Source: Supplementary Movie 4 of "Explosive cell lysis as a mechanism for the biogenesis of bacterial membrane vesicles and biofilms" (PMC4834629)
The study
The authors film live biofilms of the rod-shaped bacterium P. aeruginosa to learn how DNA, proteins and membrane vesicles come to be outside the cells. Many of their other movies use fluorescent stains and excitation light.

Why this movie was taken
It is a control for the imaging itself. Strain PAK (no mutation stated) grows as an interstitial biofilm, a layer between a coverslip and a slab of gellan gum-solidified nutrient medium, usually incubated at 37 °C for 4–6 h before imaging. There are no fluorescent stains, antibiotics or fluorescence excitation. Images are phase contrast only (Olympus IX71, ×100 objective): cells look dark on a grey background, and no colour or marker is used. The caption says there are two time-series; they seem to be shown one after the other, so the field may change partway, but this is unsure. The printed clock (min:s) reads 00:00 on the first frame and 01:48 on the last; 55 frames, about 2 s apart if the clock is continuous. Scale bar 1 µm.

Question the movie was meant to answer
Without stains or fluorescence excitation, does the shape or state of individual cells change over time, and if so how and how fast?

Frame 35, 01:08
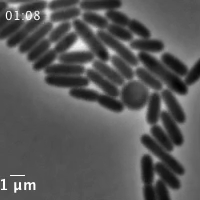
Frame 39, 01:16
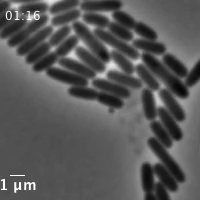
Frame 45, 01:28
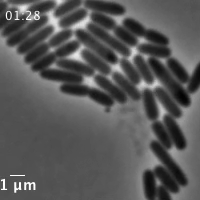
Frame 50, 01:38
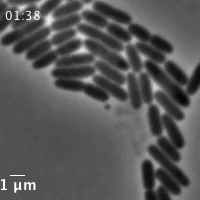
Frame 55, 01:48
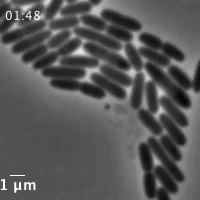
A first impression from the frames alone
Residue changes from broad faint patches to small fixed specks. Seen: at 01:10-01:14 the released material forms broad, faint, partly rounded patches. From about 01:16 it looks more granular, with small darker specks, and stays in the same region to 01:48. Established: the smear's survival for 38 s is too long for freely diffusing protein. Inference: membrane sheets may be curling, resealing or settling into vesicles within a few seconds, or DNA-bound material may be condensing. Either would be unlabelled evidence of post-lysis remodelling. Contrast is low and compression may create some of the texture.

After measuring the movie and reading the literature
Burst-cell debris breaks into smaller, lasting specks
In one of the two bacteria seen to burst in this unstained movie, the faint debris broke into smaller specks over about six seconds and then stayed put for about 20 seconds until neighbouring cells pushed in, which is compatible with, but does not prove, the membrane curling that the authors show with dye.

Two cells burst in this movie, and one of them leaves debris that can be followed. In the other, neighbouring cells close the gap within seconds. Everything below therefore rests on one event, and no stain identifies the material.

At 01:10 the residue is a pair of broad grey patches plus one sharp dark dot. It spreads along the open side and becomes finer-grained. The debris is real: its dark features are mostly 8-14 grey levels deep, where blank gel varies by about 0.8.

The first reader's timing needs correcting. The texture scale falls gradually from 4.5 pixels at 01:10 to 3.05 at 01:16 and 2.9 at 01:22, about 0.30 to 0.19 um, then levels off. Two later specks are already visible at 01:12. The specks then hold to within about 0.3 um until 01:36. After that, two cells push in, the pattern shifts and fades, and from 01:42 it no longer resembles that of 01:16. "Fixed to 01:48" is wrong.

Imaging faults do not explain the change. Re-encoding settled debris as if it had appeared suddenly, at six video settings, gave at most 3.16 pixels. Heavy added blur reached only 3.45. The original encoding is unknown, so a small contribution remains possible.

The best reading is that torn envelope breaks up, compacts and settles. The authors' dyed cells do this: sheets at 1.2 s, curved pieces at 3.7 s, rings by 5-8 s, and a second dyed event looks similar. But my measurement in the first dyed movie showed only a weak, noisy fall in texture scale. Dispersal of pieces already formed at the burst would look much the same here and is not excluded. DNA is less likely because dyed DNA is broad and fibrous, yet in the paper's Fig. 4a phase-dark specks lie under bright DNA. Curling and resealing are thus untested in this event.

The three other phase-contrast movies I opened are sampled too slowly to test the step.

The paper already reports fragments curling into vesicles within seconds, and Fig. 4a already shows leftover specks without a membrane dye. A later E. coli phage study says such vesicles persist in place. What is left is small: a dye-free time course of debris from one burst, which the paper does not describe. Deciding tests are uncompressed frames from many bursts, with membrane and DNA dyes added afterwards and DNase treatment.

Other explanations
1) Spreading and dispersal of pre-formed pieces, then sticking, with no change of membrane form: about 20%. For: specks A and B pre-date 01:16 and most change is while material moves. Against: half-width still falls from 3.55 to 2.93 px in frames 38-41, but dispersal could cause that too. Not excluded. 
2) DNA-bound or nucleoid material condensing: about 10%. For: dyed DNA stays at lysis sites for minutes, and Fig. 4a has DNA overlying phase specks. Against: dyed DNA is broad and fibrous and spreads in Movies 1 and 3. 
3) Compression as sole cause: about 3%. I re-encoded a sequence in which settled residue appears abruptly after real pre-lysis frames: at three H.264 and three MPEG-4 settings the first residue frames gave 2.43-3.16 px, never 3.5-4.5; JPEG gave 2.56-3.12. The movie's own codec settings are unknown. 
4) Motion blur or defocus: about 2%. Blurring settled frames by up to 9 px gave at most 3.22 px, and defocus of sigma 2.25 px at most 3.45 px. Cell-edge sharpness in frames 36-40 is 22.6-23.4, a little below the scene's other frames (up to 25.8), so slight softening is possible but far too small.

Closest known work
PMC4834629 (opened; the source) is nearest: same strain and event, fragments curl into vesicles within seconds; it uses membrane dye and super-resolution and does not analyse unlabelled residue. PMC8289217 (opened, passages): E. coli with T4/T7, fragments 'quickly vesicularized to form circular MVs that persisted in the same topology thereafter', with dye; in the passages read, phase contrast is used only for lysis. PMC8131026 (opened, passages): P. aeruginosa holins and eDNA; nothing on debris texture there. PMC8958291, PMC5589764: abstracts only. Left as new: only a dye-free time course of debris in one event.

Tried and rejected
A switch at 01:16: rejected. Residue fixed until 01:48: rejected after frame 49. Frame-to-frame correlation as proof of persistence: blank areas correlate too. Speck counts against pre-lysis frames: similar counts from halos, so no support. Fine/broad variance ratio: contaminated by dot and halo. Speck track E ran into a cell, tracks A and B merged by frame 54, and one blank-noise estimate included cells (noise redone). Texture scale in Movie 10 as a labelled match: only weakly supportive, inset erratic.

